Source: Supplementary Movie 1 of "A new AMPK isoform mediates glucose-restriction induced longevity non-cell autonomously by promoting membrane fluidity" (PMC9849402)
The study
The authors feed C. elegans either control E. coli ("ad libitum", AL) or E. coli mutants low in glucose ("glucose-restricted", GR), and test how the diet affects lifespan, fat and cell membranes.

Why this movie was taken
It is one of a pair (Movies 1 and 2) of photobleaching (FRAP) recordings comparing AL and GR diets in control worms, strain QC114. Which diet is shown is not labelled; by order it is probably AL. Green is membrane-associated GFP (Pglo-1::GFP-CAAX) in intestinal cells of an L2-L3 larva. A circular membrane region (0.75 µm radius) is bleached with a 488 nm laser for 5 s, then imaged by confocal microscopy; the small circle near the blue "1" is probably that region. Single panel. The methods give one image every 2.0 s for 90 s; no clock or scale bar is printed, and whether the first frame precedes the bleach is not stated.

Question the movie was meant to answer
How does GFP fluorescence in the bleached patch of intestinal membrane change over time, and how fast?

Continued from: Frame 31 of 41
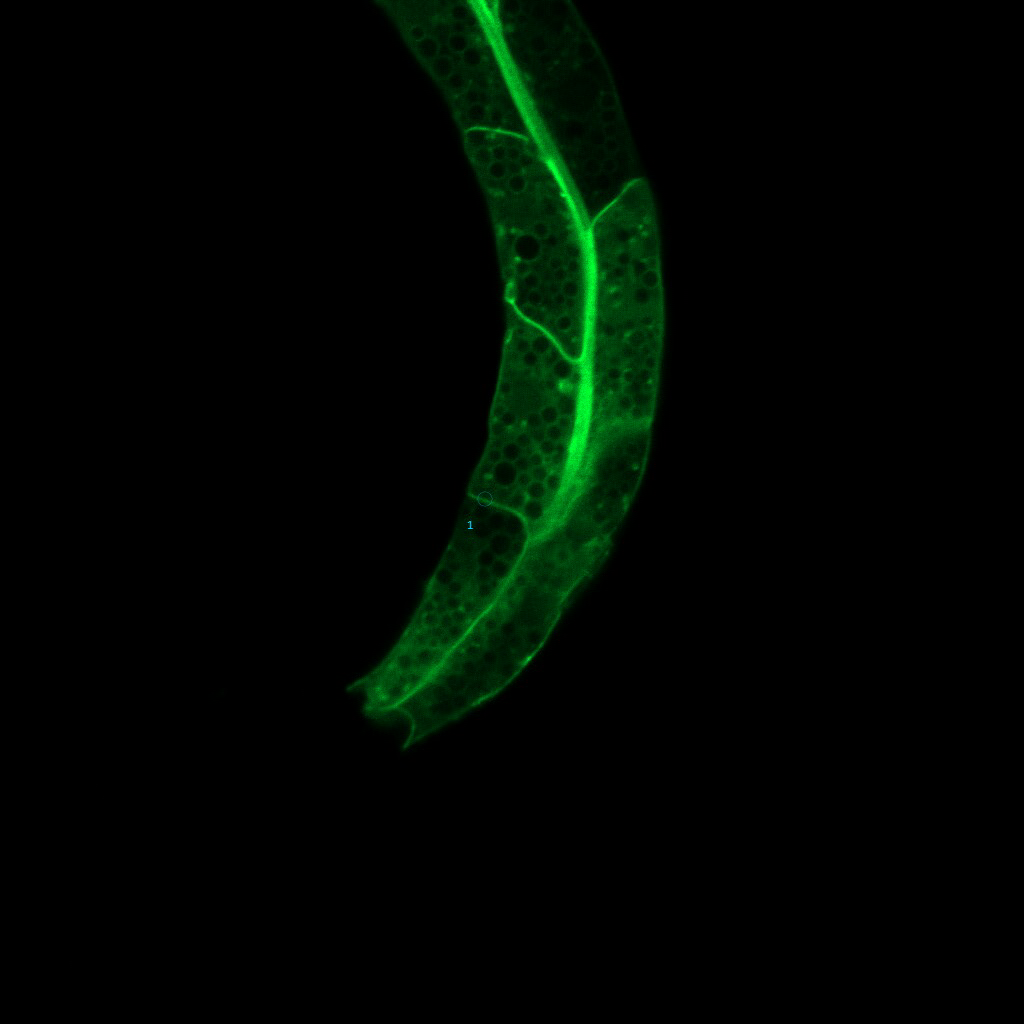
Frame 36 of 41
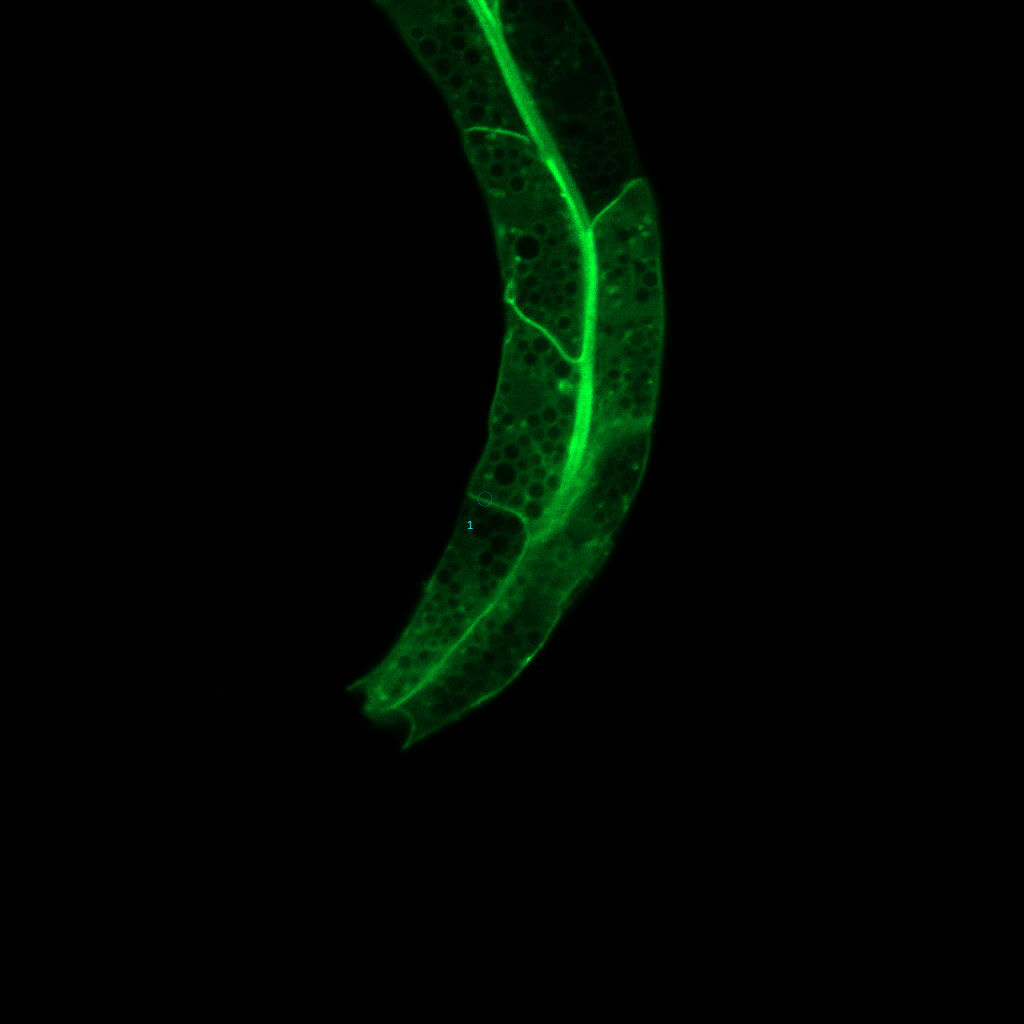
The bleached border has reached a near-steady state. About 58 s after the bleach was first seen, GFP-CAAX in the circle and at the basal corner shows no gain beyond the flicker between images. Unbleached and bleached molecules are probably still exchanging along the membrane, with little net gain.

The terminal cell has not reached that state: its cytoplasm beside the border still creeps upward, to between half and two-thirds of baseline, while the inner cell's is flat. This affects how the plateau should be read. If the terminal cell's membrane lags as its cytoplasm does, part of the missing signal could reflect slow supply rather than permanently immobile reporter. The inner cell's distant internal pool stays near 80% of baseline, so another part is probably reporter destroyed by the wide bleach and no longer available to return. Optics cannot separate the two membranes, so the shares remain a guess.

Small droplets between the inner cell's largest droplet and its apical surface change outline again, while that large droplet and the border stay put, which fits local organelle movement.

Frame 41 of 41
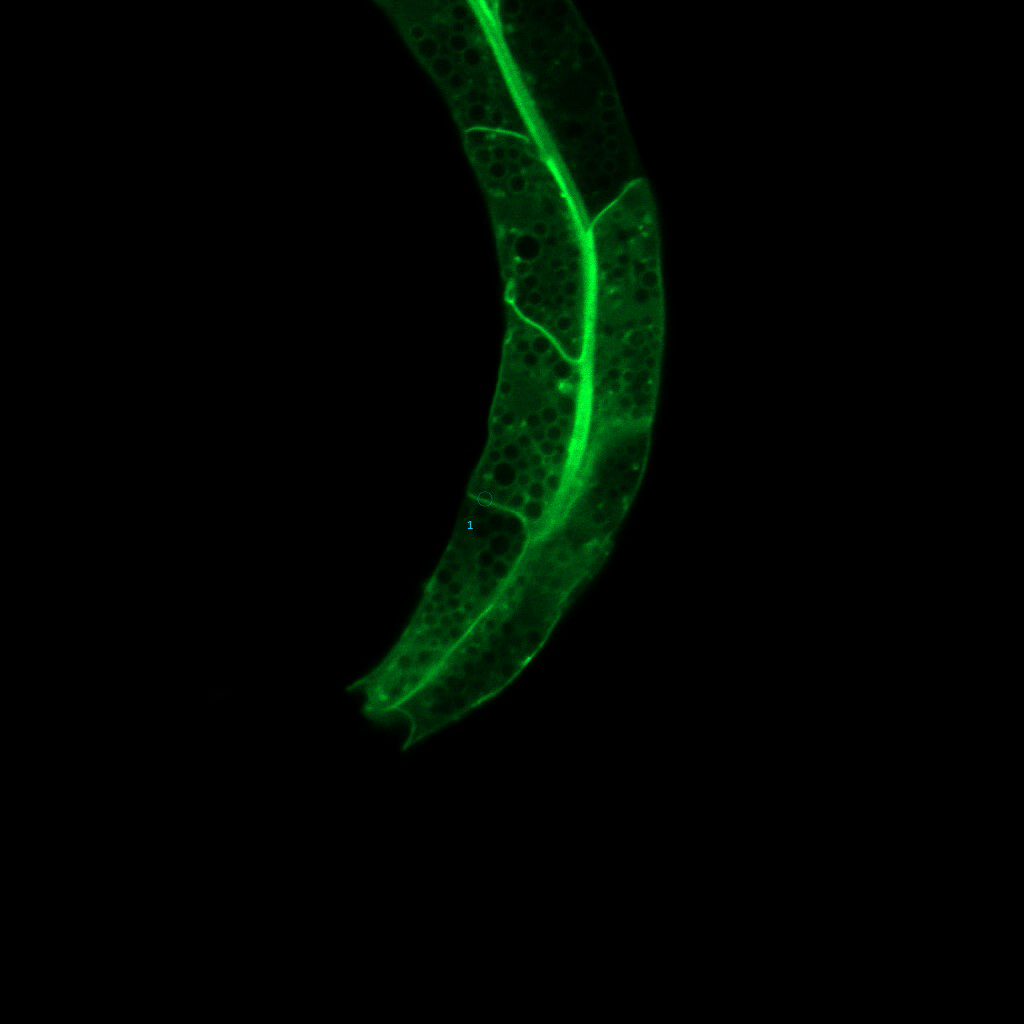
The bleached border ends the recording at its plateau. About 68 s after the bleach was first seen, GFP-CAAX still forms a continuous line through the circle to the basal corner, at about 64% of baseline and no brighter than 10 s earlier. Over the whole movie, half of the return came within about 9 s, about 70% within 18 s and 90% within 38 s. The reporter's mobile fraction therefore redistributes within tens of seconds, consistent with a lipid-anchored protein diffusing in a fluid membrane.

The terminal cell remains the darker neighbour, but its cytoplasm beside the border has recovered from under a tenth to between half and two-thirds of baseline, and its basal edge to just over half. Its pool refills, only more slowly than the inner cell's. The inner cell's distant nucleus-like region ends near 80% of its starting signal, so the wide bleach has used up part of that cell's reporter.

The plateau therefore combines a depleted inner cell with a lagging terminal cell, and should not be read directly as an immobile fraction. Any effect of diet on fluidity needs measured curves from many animals on both diets, matched for bleach extent.

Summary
Intestinal cells of the larva carry GFP-CAAX on the inner face of their plasma membranes, concentrated along the apical surface and thinner on lateral and basal membranes, with a weaker internal signal. Before the bleach (frames 1 to 6), the targeted border between two neighbours was steady. By frame 7 the laser had darkened its basal part, the nearby basal membranes and both cells' cytoplasm, out to about 5 µm, and slightly dimmed the facing cell. Intact reporter then returned, along the whole bleached line at once rather than as a front from the apical side. Assuming 2 s per image, the circle reached about a third of baseline by 8 s (frame 11), nearly half by 18 s (frame 16) and a plateau of about 64% by roughly 50 to 60 s. This fits diffusion of lipid-anchored GFP along a fluid membrane, with possible input from membrane out of focus and from cytoplasm. Meanwhile the inner cell's distant cytoplasm and probable nucleus dimmed by 15 to 20%, so its internal reporter is mobile and was partly used up. The terminal cell, nearer the end of the gut, refilled more slowly and was still gaining late in the recording.

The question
GFP-CAAX fluorescence in the patch falls to about 7% of baseline, rises quickly, then slows to an incomplete plateau. Half of the return takes about 9 s, and 90% about 38 s. Frames 1 and 7 show the loss, 11 and 16 the fast phase, 21 to 31 the slowing, and 36 to 41 the plateau. Correcting for fading, judged from a distant cell, changes this little. These are apparent values from displayed images: the circle mixes two membranes with nearby cytoplasm, and the wide bleach removed part of each cell's pool, so the missing third is not simply immobile reporter. In earlier work with the same reporter, an example bleach recovered fully within 30 s (PMC4833288). The companion recording, on a differently curved border, reaches half of its return in about 4 s and a plateau near 70%; two animals with unlabelled diets cannot show a dietary effect.

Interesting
First, the two neighbours recover unequally. Beside the border, the inner cell's cytoplasm returns to about two-thirds of baseline and levels off, while the terminal cell's starts lower, climbs slowly, and is between half and two-thirds at 68 s. I am confident of the difference in pace, not its cause. The terminal cell may hold more bound reporter, have more hindered routes, or have been bleached more. Bleaching each cell's basal membrane and cytoplasm separately, with matched doses, would test this.

Second, the internal signal is not one fixed pool. In the inner cell, a smooth round region about 10 µm away, probably the nucleus, loses a fifth of its signal within about 30 s while the next cell barely changes. Some reporter is therefore probably soluble, perhaps unprenylated or freed from membrane, though membrane out of focus could contribute. Soluble GFP in the same cells, plus nuclear, endomembrane and lipid markers, would separate these possibilities.

Third, one cell across the lumen, beyond the lateral border farthest from the target on that side, is much dimmer than its neighbour throughout, with a sharp step at their shared border. Uneven transgene expression is likely, but a different depth in the gut is possible. I am unsure; z-stacks with a second intestinal reporter would tell.

